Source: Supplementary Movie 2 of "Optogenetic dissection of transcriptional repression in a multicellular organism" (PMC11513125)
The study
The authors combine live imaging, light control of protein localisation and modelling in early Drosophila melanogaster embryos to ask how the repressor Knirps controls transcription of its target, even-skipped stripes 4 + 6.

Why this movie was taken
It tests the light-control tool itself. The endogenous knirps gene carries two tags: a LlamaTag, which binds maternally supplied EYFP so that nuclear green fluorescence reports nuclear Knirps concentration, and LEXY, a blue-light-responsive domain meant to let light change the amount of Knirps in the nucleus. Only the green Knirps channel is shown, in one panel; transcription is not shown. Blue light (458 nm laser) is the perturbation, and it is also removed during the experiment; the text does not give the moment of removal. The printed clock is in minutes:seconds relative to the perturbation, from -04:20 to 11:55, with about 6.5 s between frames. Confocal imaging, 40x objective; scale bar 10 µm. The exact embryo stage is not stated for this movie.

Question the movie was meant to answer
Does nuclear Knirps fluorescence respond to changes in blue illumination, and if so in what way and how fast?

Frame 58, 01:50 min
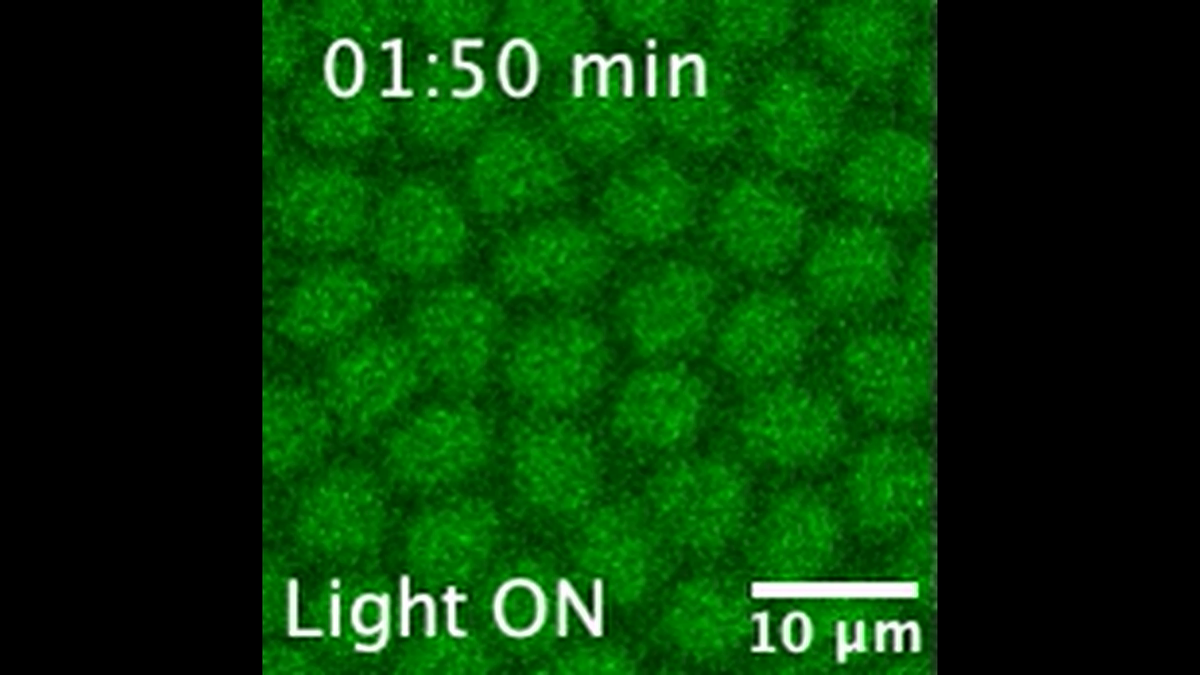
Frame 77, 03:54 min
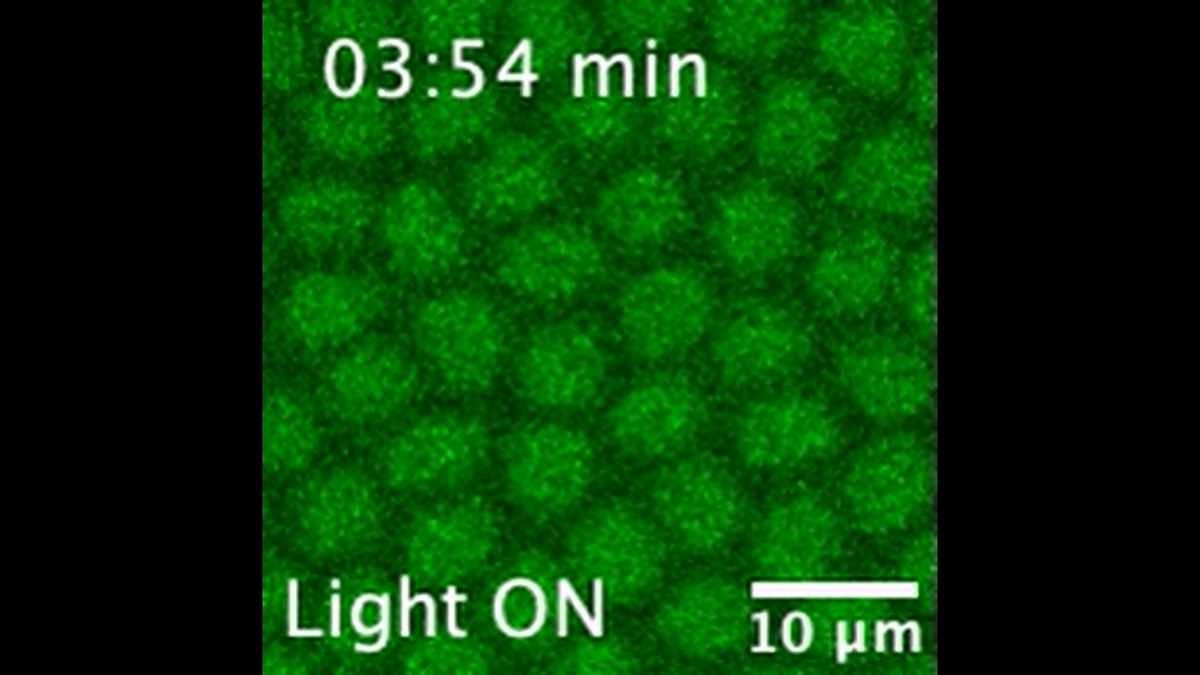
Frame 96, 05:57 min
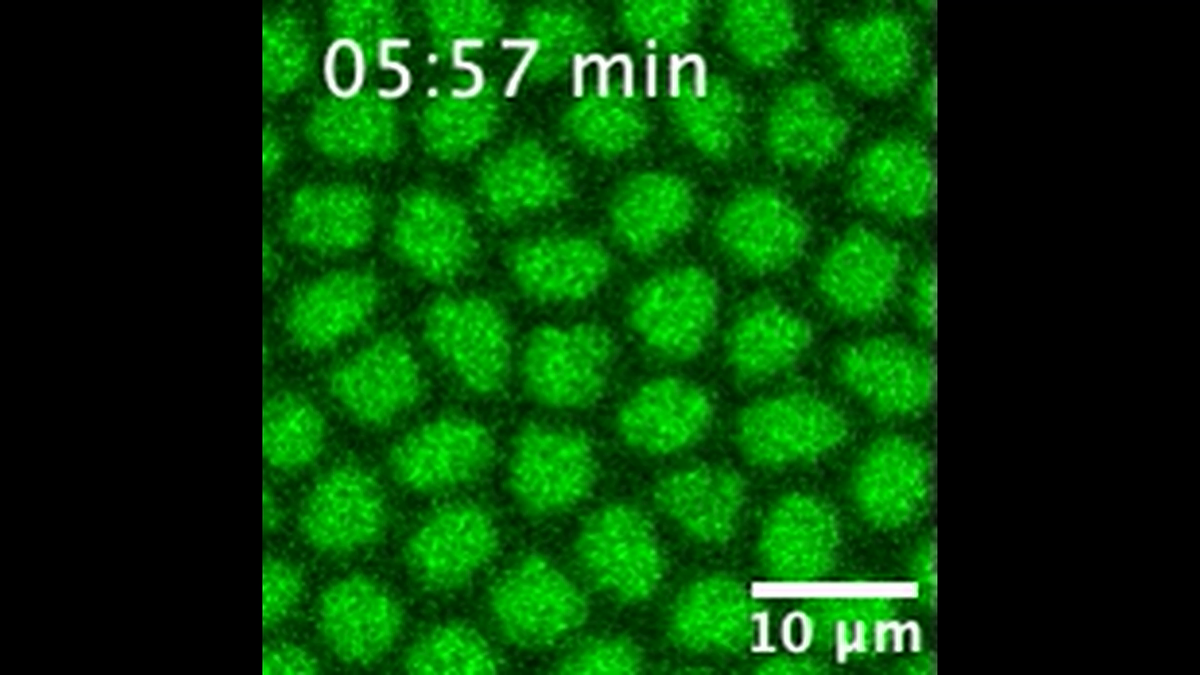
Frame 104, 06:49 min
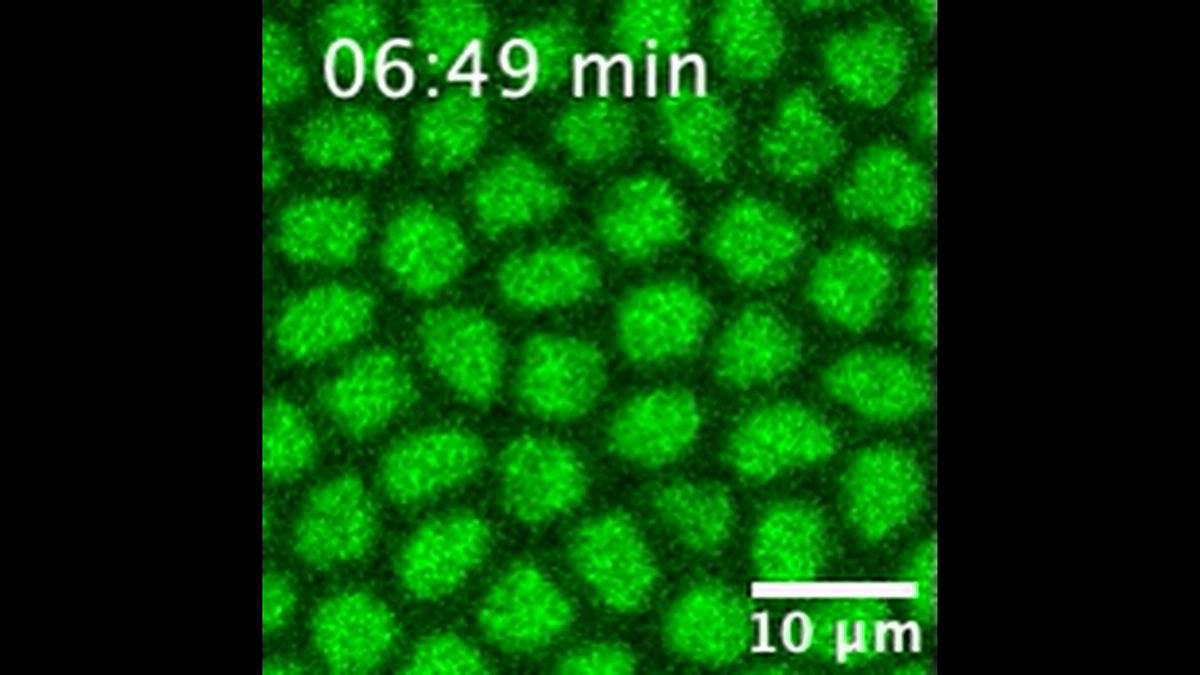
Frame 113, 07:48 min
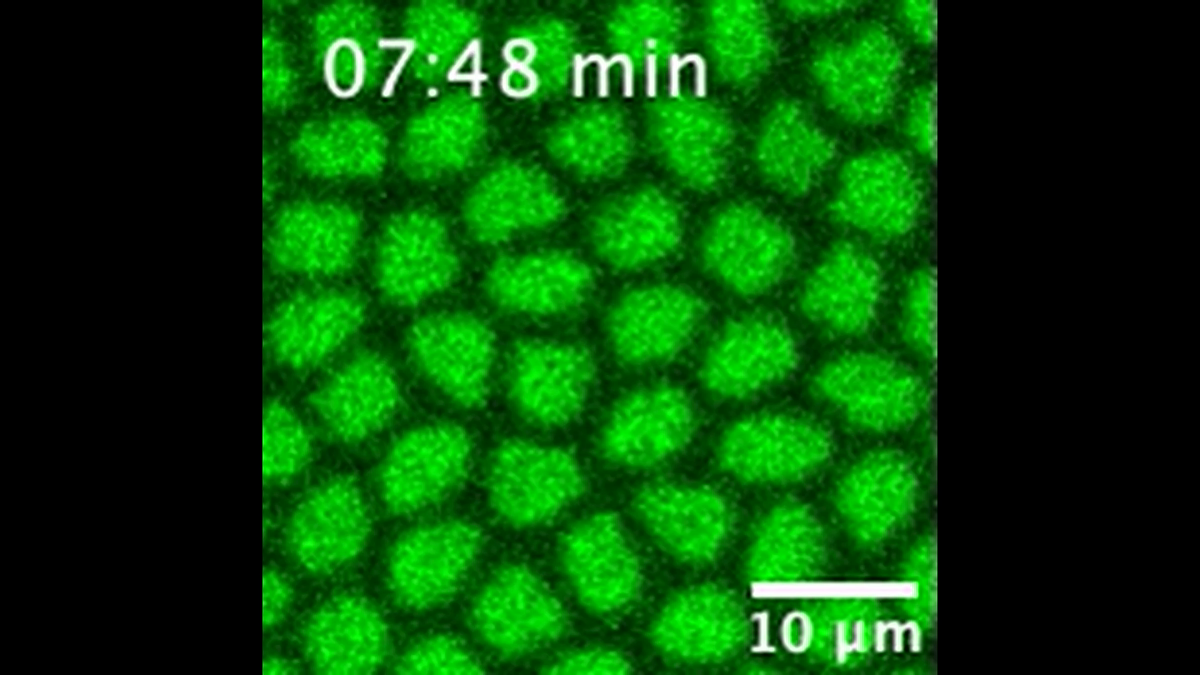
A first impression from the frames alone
Nuclear signal jumps within one frame of light-off while the cytoplasm drains gradually. By the notes' measurements nuclei gain more than a tenth within about 6 s of light-off, whereas the cytoplasm darkens over about 30 s. LOV2 is known to revert in tens of seconds to minutes, so import driven only by reversion should start gradually and should draw down the cytoplasm in step. A fast jump followed by slower refilling suggests two processes. The first could be EYFP recovering from a reversible light-induced dark state, or the end of the late dimming. The second would be true re-import. If so, the apparent refilling speed overstates Knirps transport.

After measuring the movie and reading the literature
Light-off nuclear jump coincides with an imaging change
When the blue light goes off, fly nuclei brighten within one frame, but the cytoplasm dims in that same frame and the image noise switches abruptly too, so much of the extra jump is probably a recording change rather than a second transport step.

What cannot be settled here: no no-LEXY or export-blocked control exists among the movies, and only one light-off event (Movie 2) is available. The cause of the jump is therefore inferred.

LEXY-tagged Knirps leaves the nucleus under blue light and returns afterwards. The first reader saw nuclei jump within one frame of light-off while the cytoplasm drained slowly, and proposed two processes.

The nuclear jump is there: 120.6 to 135.2 between frames 83 and 84, up in 29 of 29 tracked nuclei, against scatter of about 1.3. It exceeds a single exponential with drift by about 8 counts. The contrast with the cytoplasm is not supported. Cytoplasm falls 3.1 counts in the same frame, around 26 of 29 nuclei, and each compartment has then made about a third of its change to frame 92. They part only later, when cytoplasm levels off and nuclei keep filling; synthesis or out-of-plane supply could explain that (inference).

The main finding is in the noise. At matched brightness, light-on frames have 0.76 of the noise variance of light-off frames, switching fully within one frame at both edges although Knirps has moved only partly. Movie 4 also drops at light-on, and its Knirps-poor region gains green at once while red is unchanged. So the recording differs, and 458 nm light adds green signal.

I infer that light-on images are also scaled by about 0.76. That factor predicts the nuclear value at both edges within about 2 counts and cuts the per-nucleus contrast step from 18.2 to 3.6, below the following step of 8.6. Against this, 20 of 29 nuclei still step up, the recovery fit prefers 0.857 (leaving 10.6), extra averaging would lower noise without scaling means, and contrast in Knirps-poor nuclei of Movie 4 falls to 0.62, more than gain alone gives. A genuine fast import phase therefore remains possible. An EYFP dark state is disfavoured.

The paper's Fig. 1G plots nuclei only, with a gradual recovery and no jump; smoothing the movie did not reproduce the whole curve. Figs 2 and 3 and Supplementary Fig. 9 show no light-off. The nearest earlier study, LEXY-Twist in fly embryos, used mCherry and so did not face EYFP crosstalk.

Consequence, if the scaling holds: the apparent 55% loss of nuclear excess in this movie would be about 40%. This cautions about reading the movie; it does not test the paper's conclusions.

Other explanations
1. Fast genuine re-import phase (two pools, or export stopping at once). For: two exponentials fit as well as a step; cytoplasm falls with the nuclei in 26 of 29 places. Against: the noise switch means intensities may not be comparable across the boundary, and after correction the first step is no larger than, or close to, the next one (3.6 or 10.6 versus 8.6). About 0.25 for most of the excess.
2. EYFP leaving a light-induced dark state (first reader's favourite). For: YFP photoswitching is known. Against: cytoplasm dims rather than brightens at light-off; green rises at light-on where Knirps is low; it does not by itself change noise at matched brightness. Not excluded as a minor part. About 0.05.
3. Additive 458 nm green signal alone. Shown at light-on in Movie 4, but its removal should dim everything, so it can explain part of the cytoplasmic fall, not the nuclear rise. About 0.03.
4. Display rescaling with a photon-free offset. Predicts light-on variance about 13 and 23 at brightness 80 and 110; observed about 19 and 28 (arithmetic). Unlikely, not excluded through compression.
5. End of a late dimming. Not supported: nuclei are flat at 119.8-120.9 in frames 78-83.
6. Focus jump. Not supported as main cause: nuclear mask fraction is 0.46 on both sides and the noise switch occurs at both light edges.

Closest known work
Nearest: PMC11513125 (source, opened): same cycle, plotted as a smooth single-exponential recovery; no jump, cytoplasm trace or recording change discussed.
PMC8387026 (opened, passages): LEXY/iLEXY Twist in fly embryos, 458 nm, export half-times of 30 s or less, LEXY full recovery about 4 min. Same tool and tissue; mCherry read-out, so EYFP excitation by 458 nm does not arise.
PMC4748110 (opened, passages): original LEXY, export half-time under 1 min, full recovery about 15 min attributed to LOV2 reversion; mCherry every 30 s, too coarse for a 6 s step.
PMC4169462 (opened, passages): photoswitching, including CFP/YFP, distorts FRAP kinetics; same kind of warning, different mechanism.
PMC11993255 (opened, passages): reversible Dorsal-LEXY; no such artefact in the passages read.
PMC11574349: search result only, not opened.
Crosstalk between optogenetic and imaging light is a general problem (abstracts only). Left as new: only the light-locked noise and intensity change in this paper's movies, a technical note.

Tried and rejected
Duplicated or spliced frames: none, minimum consecutive difference 13 counts. Late dimming: absent. Light-off timing within a frame: does not remove the excess. Lagged reversion-then-import on raw nuclei: no better than one exponential (52.8 vs 51.5). Blur as cause of the lower noise: power falls similarly across mid and high spatial frequencies. Shared fits of raw nucleus and cytoplasm: one time constant 141.7, with steps 118.8, two time constants 118.6, so step and fast phase cannot be separated by curve shape. Movie 1 noise control: too unstable. Knirps-poor contrast in Movie 4 as a test of gain on the mean: ratio 0.62, confounded by residual export, inconclusive.

